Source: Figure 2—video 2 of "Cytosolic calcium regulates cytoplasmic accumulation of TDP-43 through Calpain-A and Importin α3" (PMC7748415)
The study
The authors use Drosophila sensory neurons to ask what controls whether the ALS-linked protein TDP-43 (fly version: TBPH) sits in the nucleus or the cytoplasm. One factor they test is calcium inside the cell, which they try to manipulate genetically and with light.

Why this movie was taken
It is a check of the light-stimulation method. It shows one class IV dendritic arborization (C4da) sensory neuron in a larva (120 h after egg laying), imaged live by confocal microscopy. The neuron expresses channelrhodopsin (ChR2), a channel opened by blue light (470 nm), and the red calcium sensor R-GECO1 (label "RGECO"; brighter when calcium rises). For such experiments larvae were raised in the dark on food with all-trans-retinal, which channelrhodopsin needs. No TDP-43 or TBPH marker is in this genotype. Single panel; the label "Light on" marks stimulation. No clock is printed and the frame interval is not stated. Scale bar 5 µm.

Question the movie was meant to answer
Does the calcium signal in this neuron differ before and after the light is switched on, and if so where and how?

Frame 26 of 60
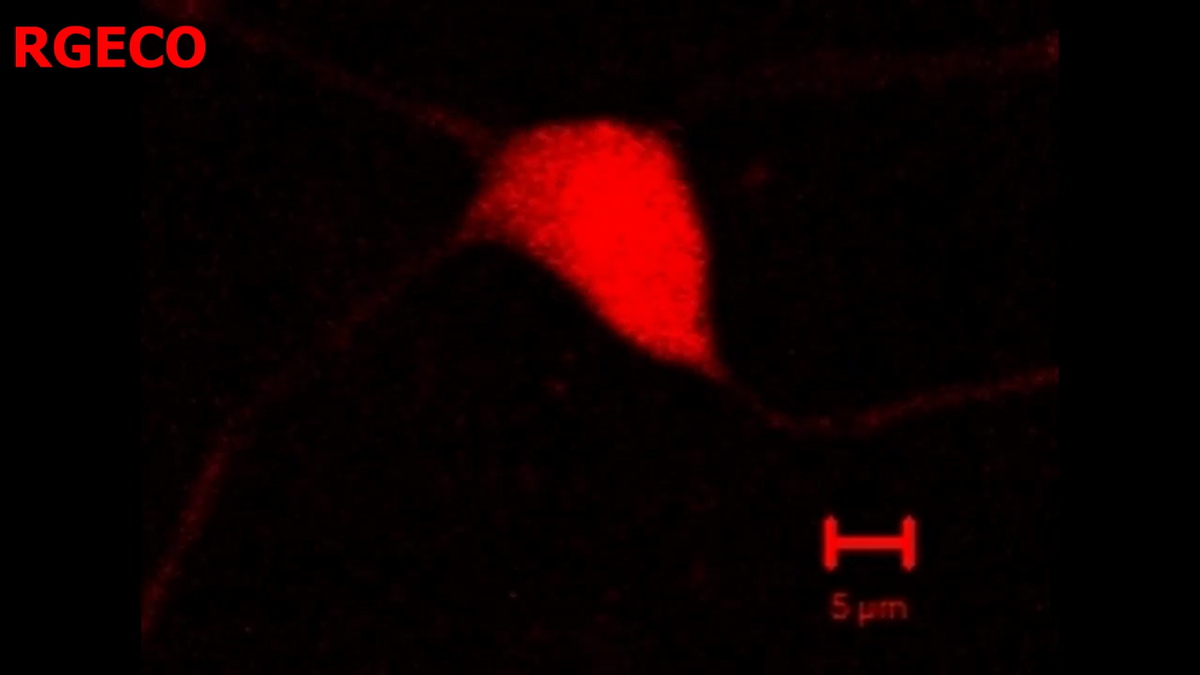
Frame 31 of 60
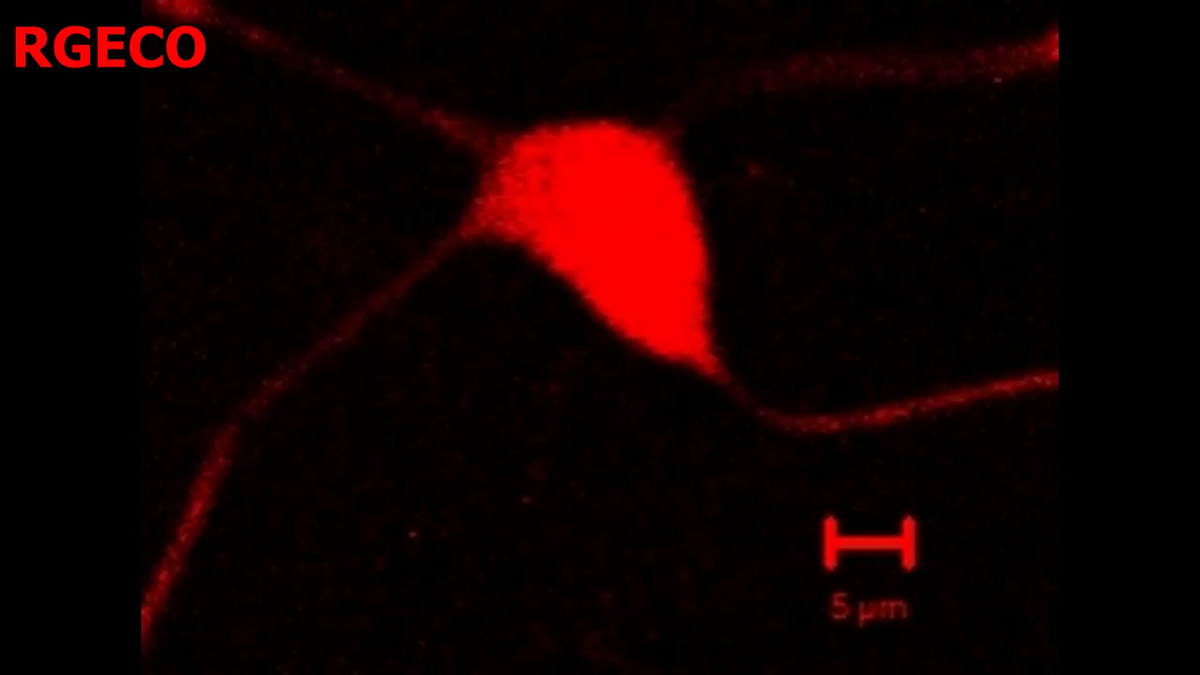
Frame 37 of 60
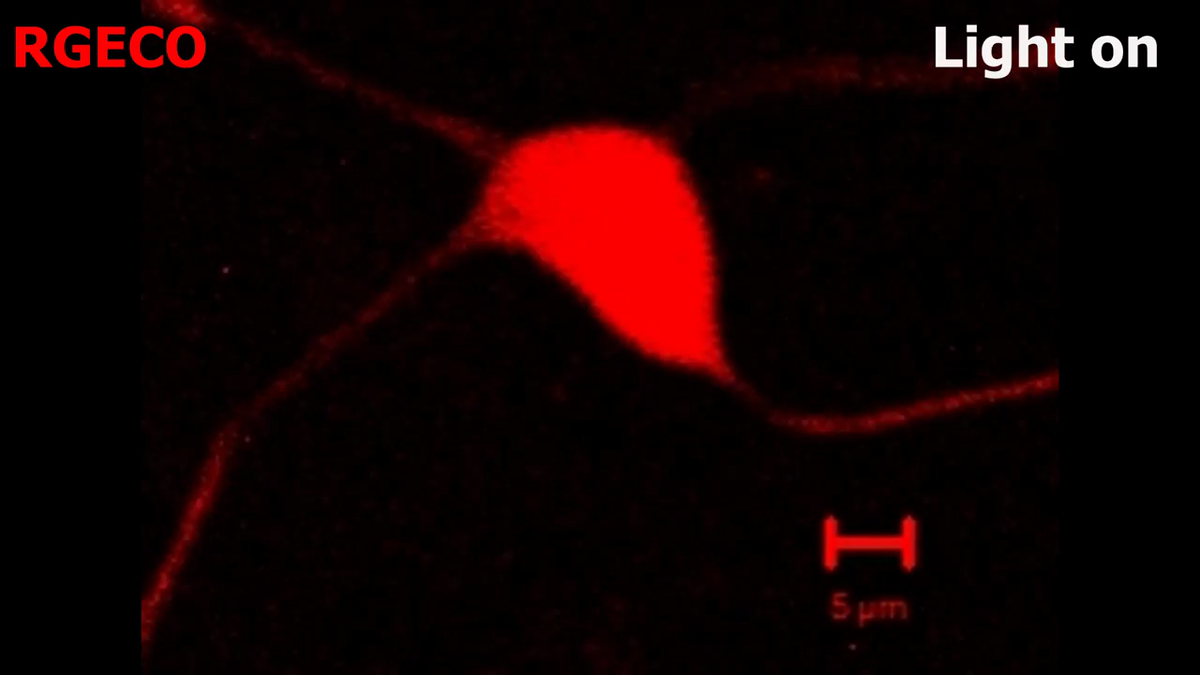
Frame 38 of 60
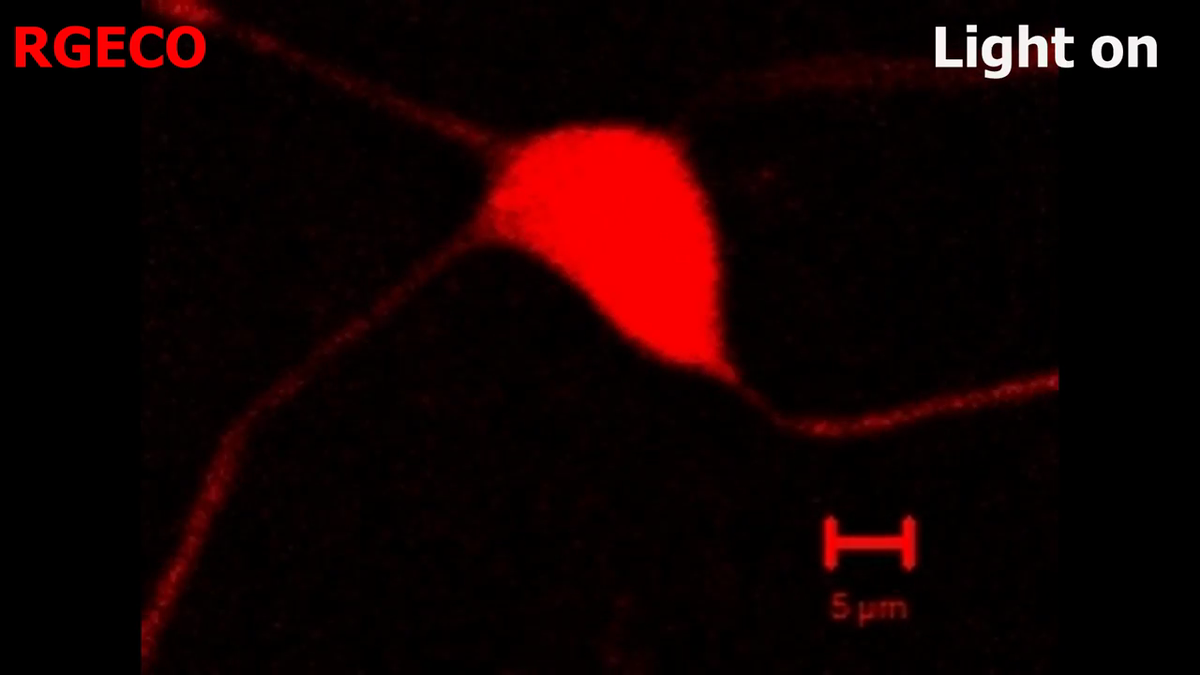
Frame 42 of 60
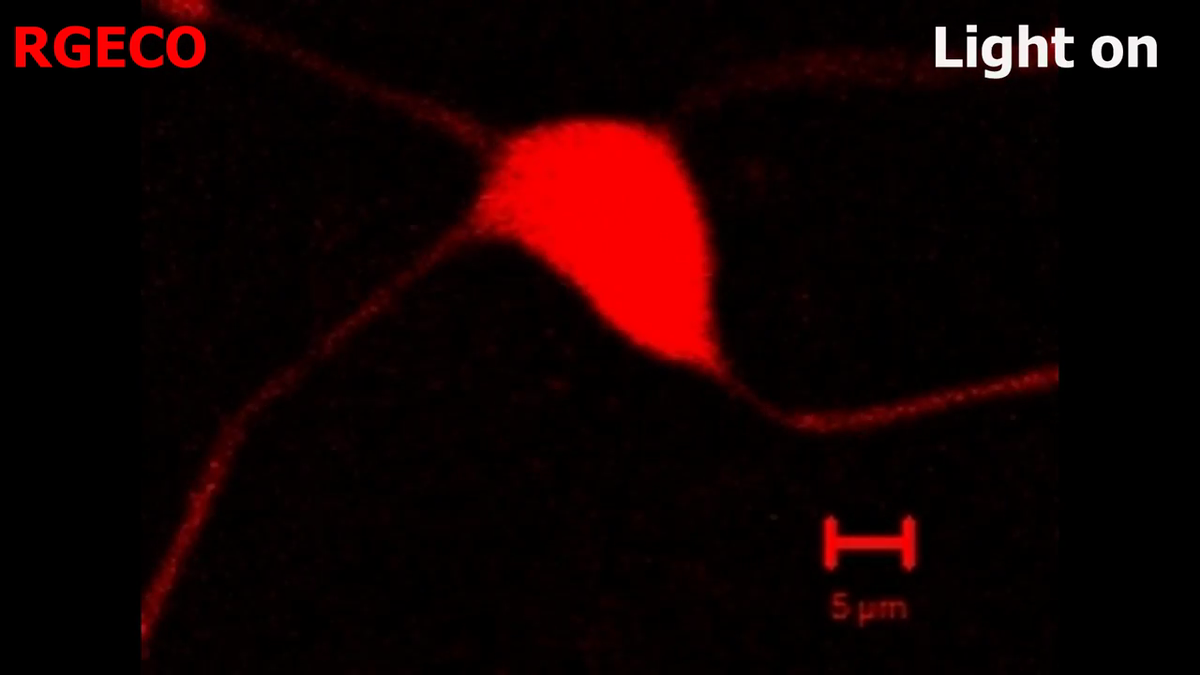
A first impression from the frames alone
R-GECO1 rises in all compartments within one image at light onset, proportionally more in the outer neurites. Frames: the last pre-step image is at baseline, and the next shows the soma and every process brighter, by about twofold in the processes near the soma and threefold farther out (estimates from the earlier notes). No spreading front is resolved. Position cannot explain it: frames 1 and 38 have the soma in a similar place, yet the processes are far brighter in frame 38. The outside spot does not brighten, so higher gain or stray light is unlikely. Knowledge: ChR2 in the membrane of every compartment could depolarize the cell together, and thin neurites have more membrane per volume, but blue light can also brighten R-GECO1 directly. Inference: ordinary photoswitching at equal dose should give similar proportional gains everywhere, so a true neurite-soma difference would favour calcium. Saturation, background offset and depth prevent that conclusion here.

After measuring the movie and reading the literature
Blue light brightens neurites more than cell body
In the one fly pain neuron filmed, the red calcium sensor brightens everywhere within one image when the blue light comes on, about two- to threefold in the thin processes but only about one-and-a-half-fold in the cell body; without a control larva this could be calcium, a direct effect of blue light on the sensor, or both.

What cannot be tested comes first. There is no imaged larva without retinal, without ChR2 or with an insensitive sensor, and the only other movie shows behaviour. The cause of the brightening is therefore open, and everything below concerns one cell and one light onset.

A larval pain-sensing neuron carrying ChR2 and the red calcium sensor R-GECO1 brightens throughout when the light comes on. The movie contains 30 distinct images, 15 before and 15 after, about 1 s apart. In the first image after the step, the soma and all four processes are brighter. Neurite segments average 2.0 to 3.0 times baseline, against earlier fluctuations of at most 0.27. Their widths do not change, so focus is not the cause; a spot outside the cell stays constant. No spreading front is resolved.

The reader thought saturation and background prevented comparison with the soma. Much of that can be overcome. Clipping flattens the whole-soma gain to 16-18%, close to the paper's ~20%; whether theirs was clipped likewise is inference. Fitted on unclipped edge pixels with movement removed, the soma gain is 1.3-1.5 in the first image and about 1.6-1.8 later, against 2.2-3.3 in the five neurite segments. At equal starting brightness, the first image gives 1.3, 2.1 and 3.2 for soma edge, near and far neurite. No display curve can do that.

Some measurements go the other way. Later uncorrected soma-edge values nearly reach those of the near neurites, and corrected extremes touch in single images. The upper-left neurite reaches only about twofold. Baselines drifted before the light. The difference is firm for far neurites and weaker close to the soma.

R-GECO1 itself brightens in blue light, and in worms the response was identical without retinal. The reader expected photoswitching to be equal everywhere, but it depends on calcium state, so unequal gains do not by themselves prove calcium. The soma gain is artefact-sized; the far-neurite gain is larger. The soma also takes about two images more to level off, resembling slower soma calcium reported with heat in this neuron class. I put calcium as a major part of the neurite rise at 0.6.

The source reports the step, plots a three-neuron mean and shows the brighter neurites without comment; Fig 3 has a retinal control, but for another assay. What is left is one cell's neurite-soma comparison and a caution: the 'mild 20%' is probably compressed by saturation and lacks a photoactivation control. Imaging retinal-free larvae at lower gain would decide it.

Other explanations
1) R-GECO1 photoactivation alone, about 0.35. For: published, fast, and present without retinal in worms. The effect depends on calcium state (about +50% free, -40% bound), so different resting calcium could give unequal gains; the first reader's premise of equal gain everywhere is unsafe. Against: far-neurite gain above those figures. Not testable here. 
2) Saturation or display curve as sole cause of the difference: rejected (equal-brightness comparison; unclipped motion-corrected fit). It does flatten the whole-soma value to 16-18%. 
3) Focus or position change: rejected as cause of the step (unchanged widths; fitted shift under 1 px between baseline and image 16). Movement does affect later soma-edge values. 
4) Gain, stray light or exposure change: unlikely (background 4.6 to 5.1; spot unchanged). Direct excitation by blue light would give one common factor. 
5) Calcium-insensitive sensor in the soma, or soma sensor closer to saturation at rest: not excluded, no test available; could explain much of the difference. 
6) Soma haze diluting the innermost neurites: likely explains part of the near-to-far trend.

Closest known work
Nearest biology: PMC4786431 (opened, passages): heated class IV neurons show global dendritic calcium transients needing L-type channels, with slower soma signals. Same cell class and dendrite-soma contrast; differs in stimulus (infrared heat) and sensor (ratiometric TN-XXL). 
Nearest artefact: PMC3586699 (opened, passages): R-GECO1 photoactivation, identical in worms with and without retinal. Same sensor and ChR2 pairing; no neurite-soma comparison in the passages read. 
PMC8390926 (opened, passages): class IV axon, dendrite and soma calcium after 405-nm damage. 
PMC9678358 (opened, passages): class IV force responses in soma and dendrites, Ca-alpha1D. 
PMC9795003 (opened, passages): hippocampal calcium faster but smaller in dendrites than soma, so a larger dendritic signal is not universal. 
LEFT AS NEW: one cell's neurite-versus-soma R-GECO1 gain under ChR2 light, cause untested.

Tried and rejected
Saturation, gamma and black-level clipping as sole cause; focus change; held frames inflating the sample (30 distinct images), with the last copy of each image used so codec settling does not matter. A front within image 16: soma strips all stepped in that image with no orderly trend. Uncorrected soma-edge values after image 16: edges disagreed (x0.79 to x3.18), so the gain was refitted with motion correction. Outermost upper-left quarter, dropped as contaminated. A continuous gradient along each neurite was not adopted: after background subtraction most of the change is near the soma, where haze is expected.

